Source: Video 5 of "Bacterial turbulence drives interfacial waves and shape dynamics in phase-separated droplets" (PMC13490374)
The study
The authors mix polyethylene glycol (PEG), dextran and motile E. coli (strain BW25113). The two polymers separate into two watery liquids, giving dextran-rich droplets in a PEG-rich surrounding liquid, and the bacteria collect inside the droplets. The authors vary the amount of bacteria and study the droplet interface, using experiments, simulations and theory.

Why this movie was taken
It gives a bright-field overview of many droplets at the higher of the two bacterial densities used (bacteria take up about 34 ± 3% of droplet volume). It was recorded with a 10× objective on an inverted microscope. There is one greyscale panel and no fluorescent marker; the droplets are the dark-outlined bodies, of various sizes. The droplets are denser than their surroundings and settle towards the chamber bottom. The printed clock runs from 0.2 s to 99.8 s, roughly 0.4 s per distinct frame; some frames are repeats. Scale bar 100 µm.

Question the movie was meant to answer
At this bacterial density, what do the outlines and positions of droplets of different sizes do over time, if anything?

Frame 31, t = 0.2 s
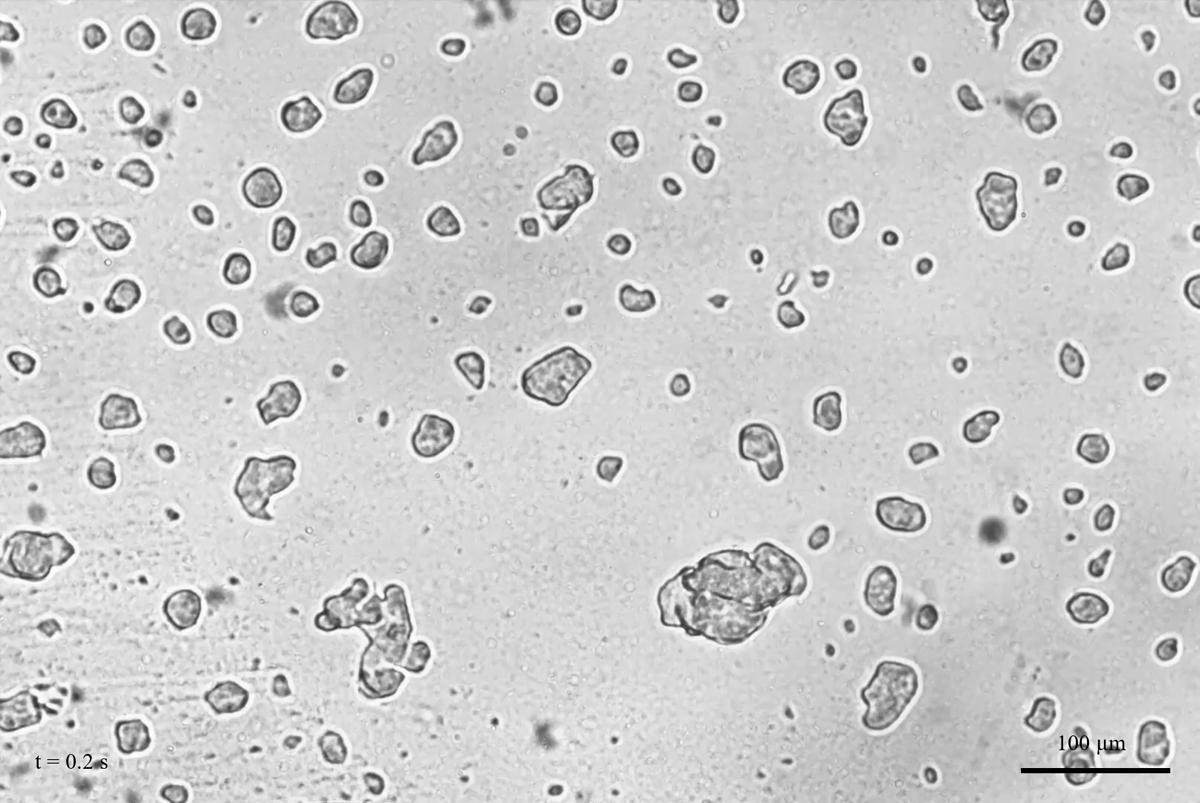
Motile E. coli are confined in dextran-rich droplets suspended in a PEG-rich liquid. Each cell normally rotates its flagella, powered by the proton motive force, and swims in runs broken by tumbles. At a boundary, swimmers tend to linger and push outward. Interfacial tension between PEG and dextran phases is typically extremely low, so piconewton-scale pushes from single cells, especially when several act together, could plausibly bend an interface that tension would otherwise pull round. With bacteria filling about a third of the droplet volume, crowding may also align neighbours and coordinate their pushing. The movie tests whether this activity keeps reshaping droplets and moves them along the chamber bottom, and whether size matters.

The droplets are already far from the spheres expected of a relaxed, passive liquid: many have corners, flattened sides, lobes or tapered tips, while others, especially among the smaller ones, are nearly round. Their mottled interiors fit dense bacterial packing, although individual cells are not clearly resolved. Two large assemblies retain internal boundaries, so they are probably droplets touching or overlapping without having fully merged. Bacterial pushing is the likely cause of the distortion, but recent mixing, contact or adhesion to the floor could also leave irregular shapes; one frame cannot show whether the outlines are fluctuating.

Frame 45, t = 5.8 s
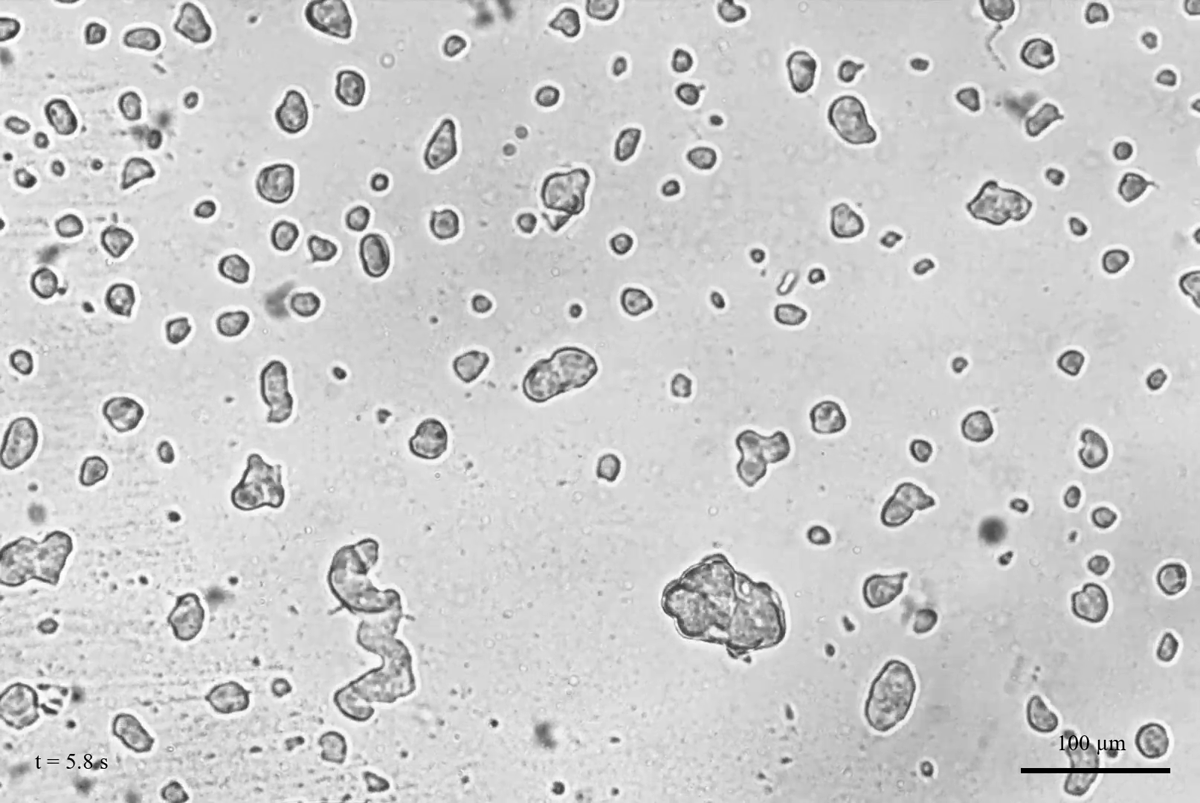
The bacteria keep driving the interface out of its rest shape: droplets of nearly all sizes redraw their outlines within about a second, while most centres shift by less than a droplet width. This weakens my earlier alternatives of leftover mixing or floor adhesion as the main cause. Distortion also reverses. One mid-sized droplet goes from roundish to elongated to lobed and back to nearly round, and a larger kidney-shaped one twists into an S, then smooths into an ellipse. Interfacial tension is therefore probably still restoring shape whenever groups of swimmers turn or stop pushing together.

Larger droplets make multiple lobes and waists, whereas the smallest show mainly corners, dimples or short tips, perhaps because they hold fewer cells and curve more sharply. The branched assembly becomes a continuous body, then stretches into a sinuous chain with a thin waist; separation is not clear. Its partner rearranges but keeps its internal boundaries. Fine tails on a few droplets may be interface drawn out by one or a few swimmers.

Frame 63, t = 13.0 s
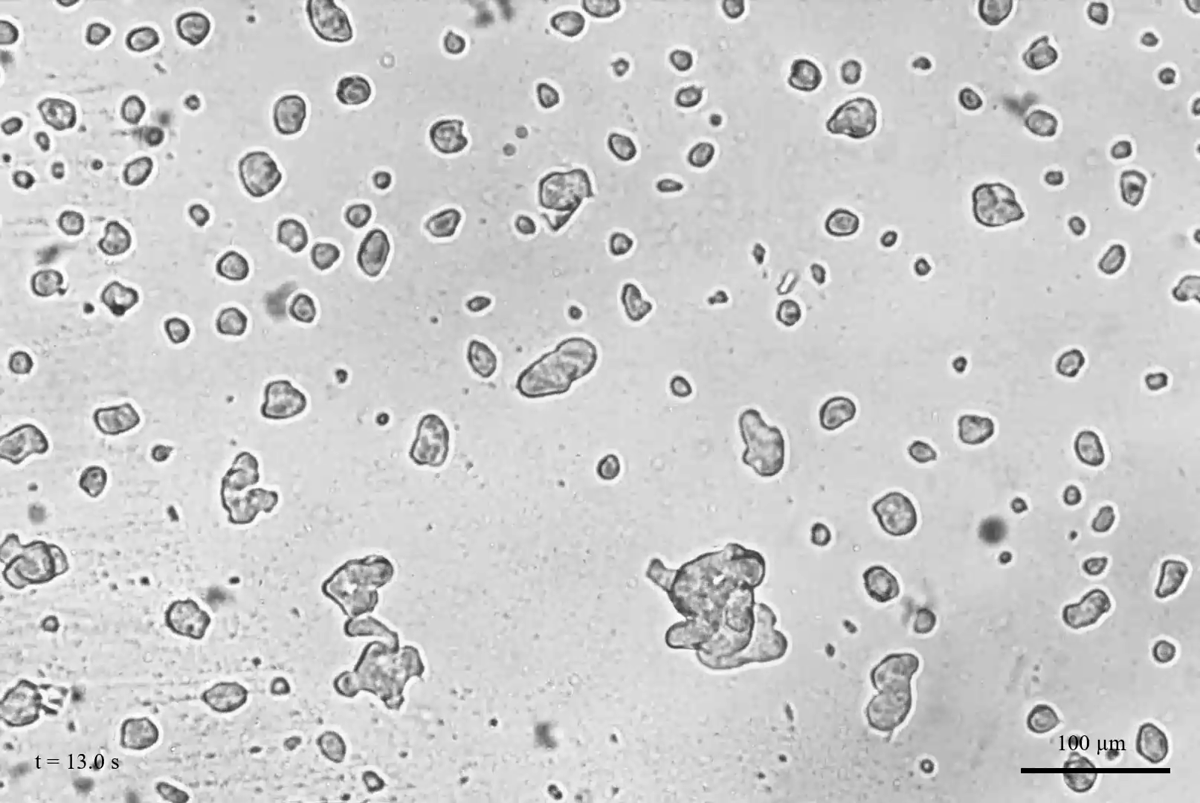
The bacteria are still driving the interface with no sign of tiring, and in the largest bodies their pushing is now strong enough to strain the droplets' integrity. The sinuous chain's waist gives way to a visible gap by about 9.4-9.8 s. The upper part then sends an arm toward the lower one, and by 11.8 s the gap lies higher, with the middle lobe now going with the lower body. This suggests breakage, re-contact and transfer of material, although a very thin bridge or overlap in depth could be missed.

The thinnest projections can break off. A droplet at the edge of view trails a fine, wavy filament about 30 µm long, which parts from it at roughly 7 s and breaks into fragments that fade where they lie. So filaments are not always drawn back.

The crowded assembly pushes out one blunt arm, loses it, then extends another from a different side. These arms are several bacterial widths across, so groups of cells probably push them out, unlike the fine tails. Its overlapping outlines persist, so full merging is still not evident.

Reversibility also holds: a mid-sized droplet becomes kidney-shaped, grows a pointed tip, rounds up, then elongates. The smallest droplets also flex, but stay nearly in place.

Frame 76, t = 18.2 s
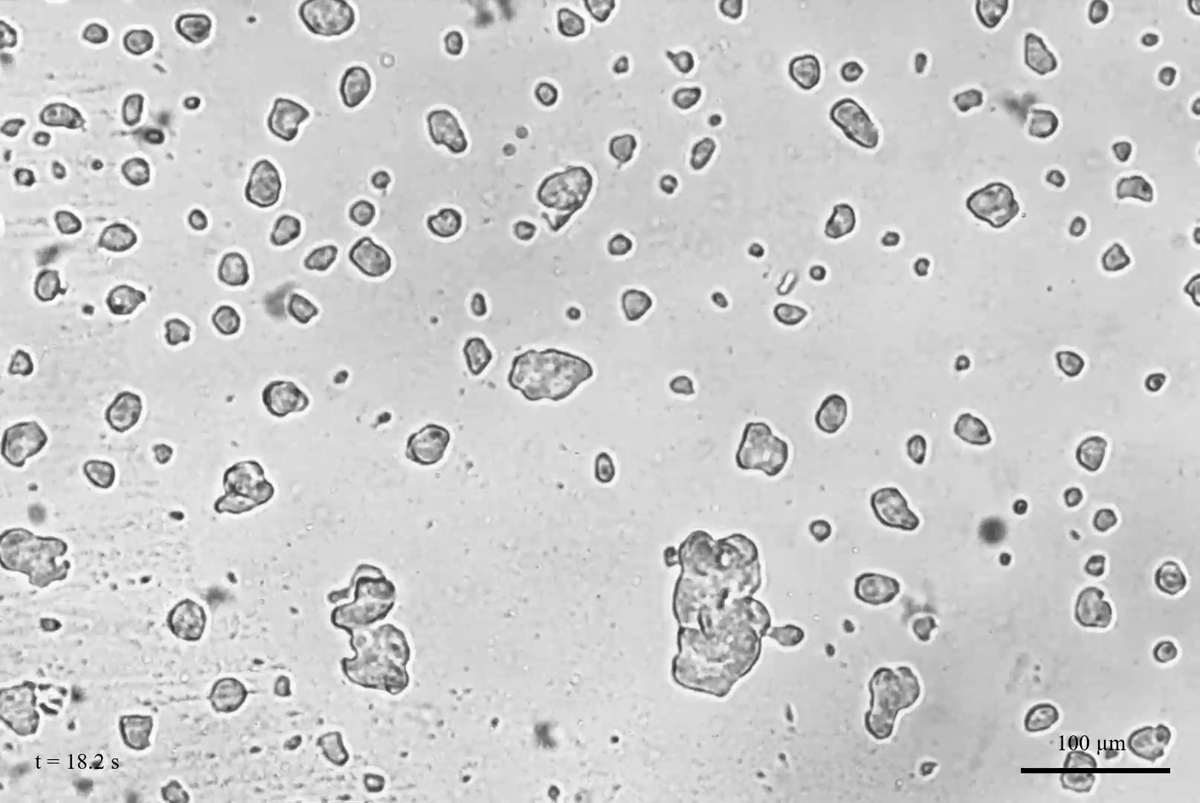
The bacteria are now remodelling the largest assembly as a whole, not just its edge. Its stacked, overlapping lobes spread into an upright column about 110 µm long by roughly 15 s, and fewer internal boundaries remain. I would soften my earlier view that its members stay unmerged: partial coalescence now looks likely, although lobes sliding out from over one another could also remove overlaps. A new side arm lengthens, then becomes a bulb on a narrow neck while the older arm shrinks to a stub. Cells probably crowd the bulb as tension narrows the neck, but release is not visible.

In the broken chain, the middle lobe switches allegiance again, linking to the upper body by 13.8 s and then being drawn in. The two bodies become compact and end up touching, still with a boundary between them.

The large elongated droplet goes from tapered to two-lobed, smooths into an ellipse by 16.6 s, then roughens again, as expected if active pushing and tension keep competing.

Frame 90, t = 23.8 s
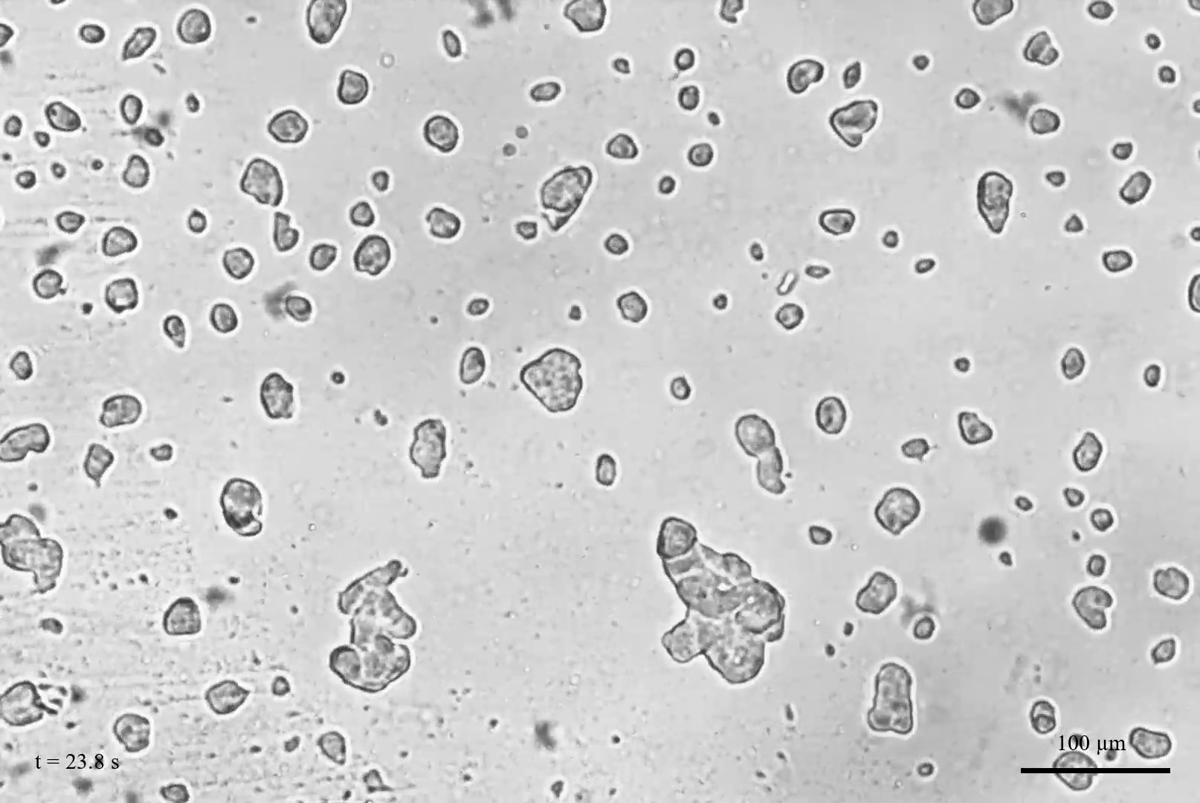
The bacteria now stretch a mid-sized droplet nearly to the point of splitting. It starts as a lobed body about 35 µm across, becomes a rod by 21 s, and by 23.8 s is two beads about 60 µm end to end, joined at a tight waist. Cells swimming toward opposite ends probably extend it, and once it is long and thin, interfacial tension may deepen the neck instead of rounding the body. The beads still touch, so this is not yet division. Its far end does shed something: a short foot narrows to a stalk with a dark tip by 22.6 s, and by 23.8 s the tip, only a few micrometres wide, sits beside the bead as an apparently separate speck.

In the large assembly, the necked bulb shrinks back against the body and no detached droplet appears beside it, so it was probably reabsorbed. Meanwhile the column frays into lobes and pushes out a lower arm and a rounded, narrow-necked head on the side opposite the old bulb. The touching pair becomes one bent body, though internal outlines leave full fusion uncertain.

The large elongated droplet instead compacts, then becomes triangular. One mid-sized droplet keeps the same hooked tail throughout, so local pinning to the floor remains possible there.

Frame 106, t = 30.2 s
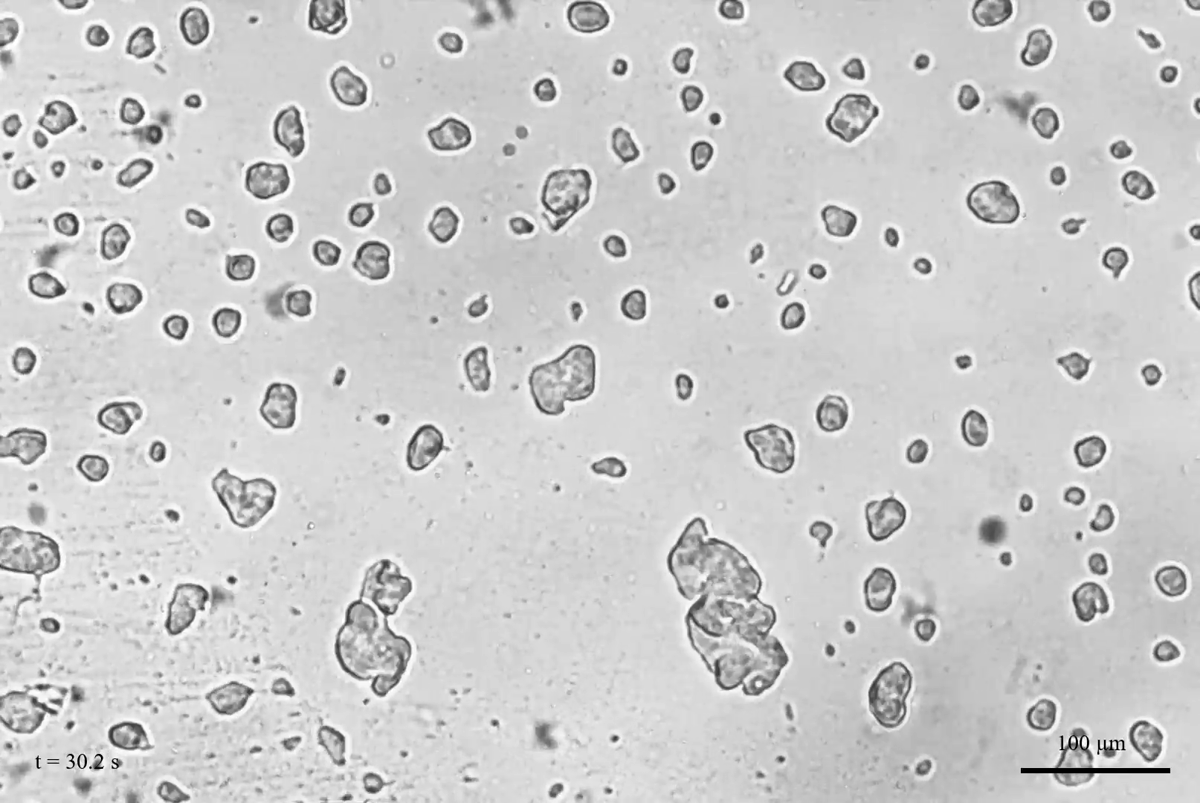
The bacteria bring one droplet back from the brink of division while thinning another to a thread. The two-bead droplet first comes closer to splitting: by 24.2-24.6 s a deep cleft leaves only a thin bridge along one side. The waist then refills by about 25.5 s, and the body is compact by 27 s, tapers again, then ends blunt and angular. A tight waist therefore does not commit a droplet to splitting: swimmers turning back through it, with tension drawing the beads together, probably refilled it. The speck shed from its tip stays put until the returning body covers it, by about 27.5 s.

In the bent body, the upper part narrows into a stalk by 27 s, which shrinks to a fine thread or gap by 28.2 s before the two parts close up again. That stalk suggests they had shared liquid, making the earlier fusion more likely.

The large assembly absorbs its head into a broad finger and withdraws its lower arm, sharpens to a point, then blunts and develops a deep waist.

The hooked tail persists while its body reshapes, which strengthens the pinning idea. The droplet at the edge of view draws a blunt arm out into a fine, curved filament about 35 µm long by 28.6 s, probably interface drawn out by one or a few cells. By 30.2 s it is kinked and joined to the body by only a very thin stem.

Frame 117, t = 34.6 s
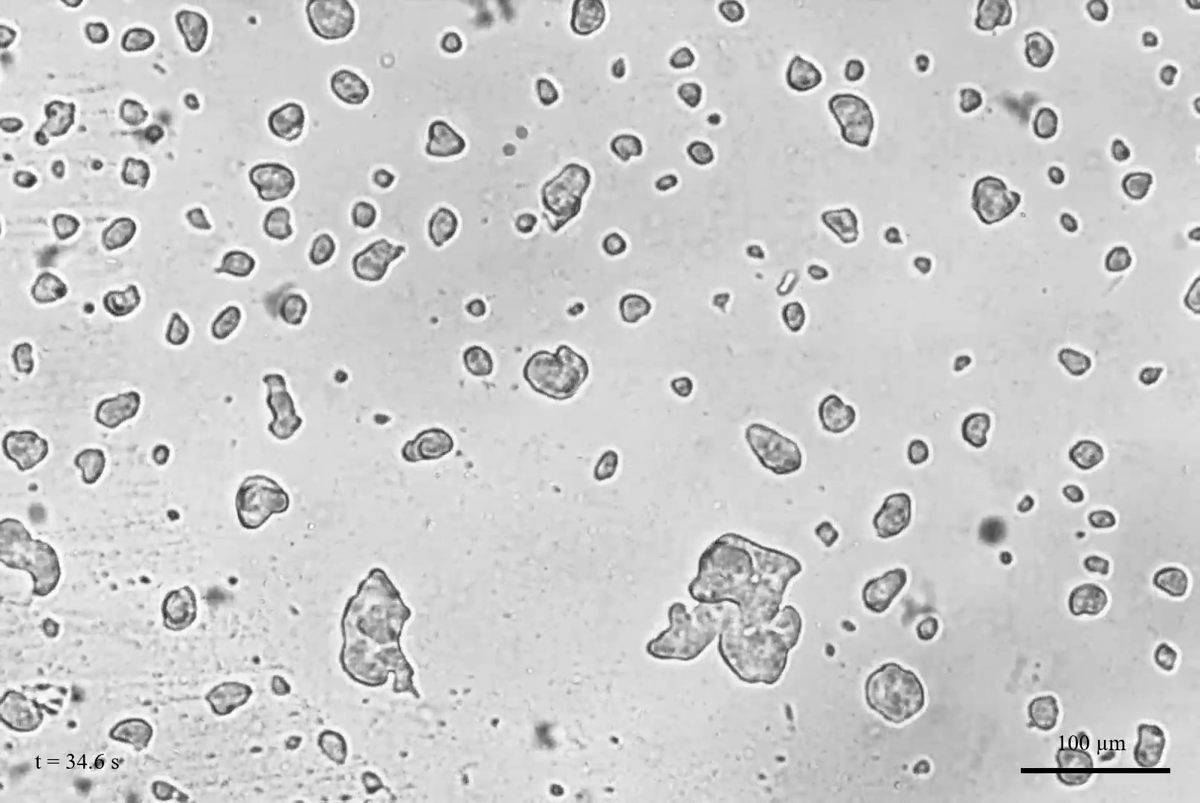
The bacteria are now folding droplets as well as stretching them, which changes how I read the internal outlines. The central droplet, the elongated one I followed earlier, starts kidney-shaped and continuous with none, then bends into lobes and by 33-34 s shows a curved outline inside it, as if one lobe had slid over another. The large assembly's upper lobe does the same. I therefore overrated such outlines as evidence of unfused droplets: overlap in depth can produce them within a single droplet.

From about 31.8 s, the large assembly pushes a new side arm out of its lower half. The arm grows to roughly 50 µm and ends on a constricted junction, still apparently touching. Cells streaming outward together probably feed it while tension pinches its base.

The bent body loses its stalk within about two seconds and becomes a broad, tailed wedge, strengthening the case for fusion. A mid-sized droplet stretches into a dumbbell, while the droplet that once twisted into an S rounds up, probably as its bacterial pushing briefly balances out. At the edge of view, the long filament parts from its droplet at about 31 s and is left behind as a fading, branched fragment, so it was shed rather than withdrawn. The hooked tail still persists.

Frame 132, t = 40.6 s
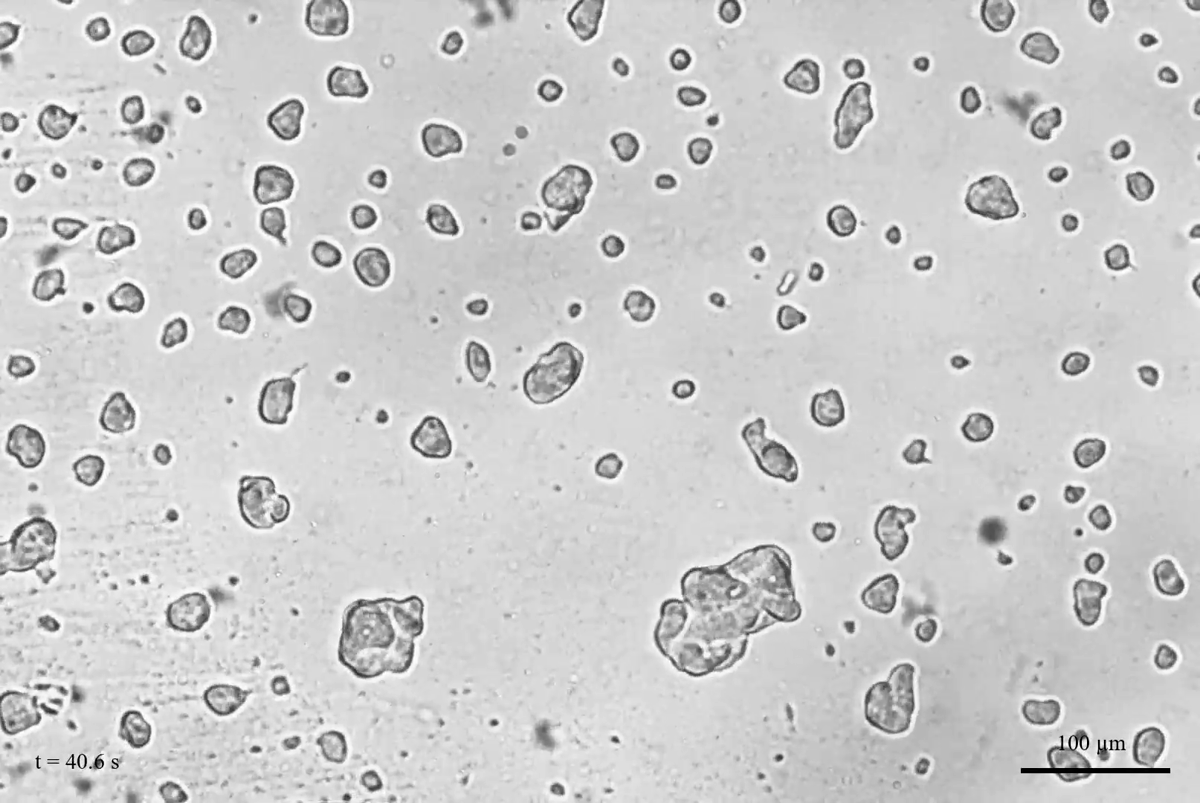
The bacteria and interfacial tension now gather the large assembly back in, so the constricted side arm did not become a separate droplet. The arm pinches to a bulb by about 36.6 s, while the upper lobe throws up a new blunt arm. Both are mostly drawn in by 38.6 s, leaving a compact, lobed mass with overlapping outlines. Liquid probably flows back through the necks once cells stop pushing outward together.

The tailed wedge also compacts, losing its tail while pushing a short arm from its opposite side. In the dumbbell, one end shrinks to a filament about 15 µm long as the other fills out, which suggests liquid and cells drained across the waist.

The central droplet folds, then becomes a smooth ellipse without internal outlines at 39.4 s before notching again, supporting overlap within one body. The droplet that had rounded up is two-lobed again, so its calm was brief. The smallest droplets still barely travel, and the hooked tail persists.

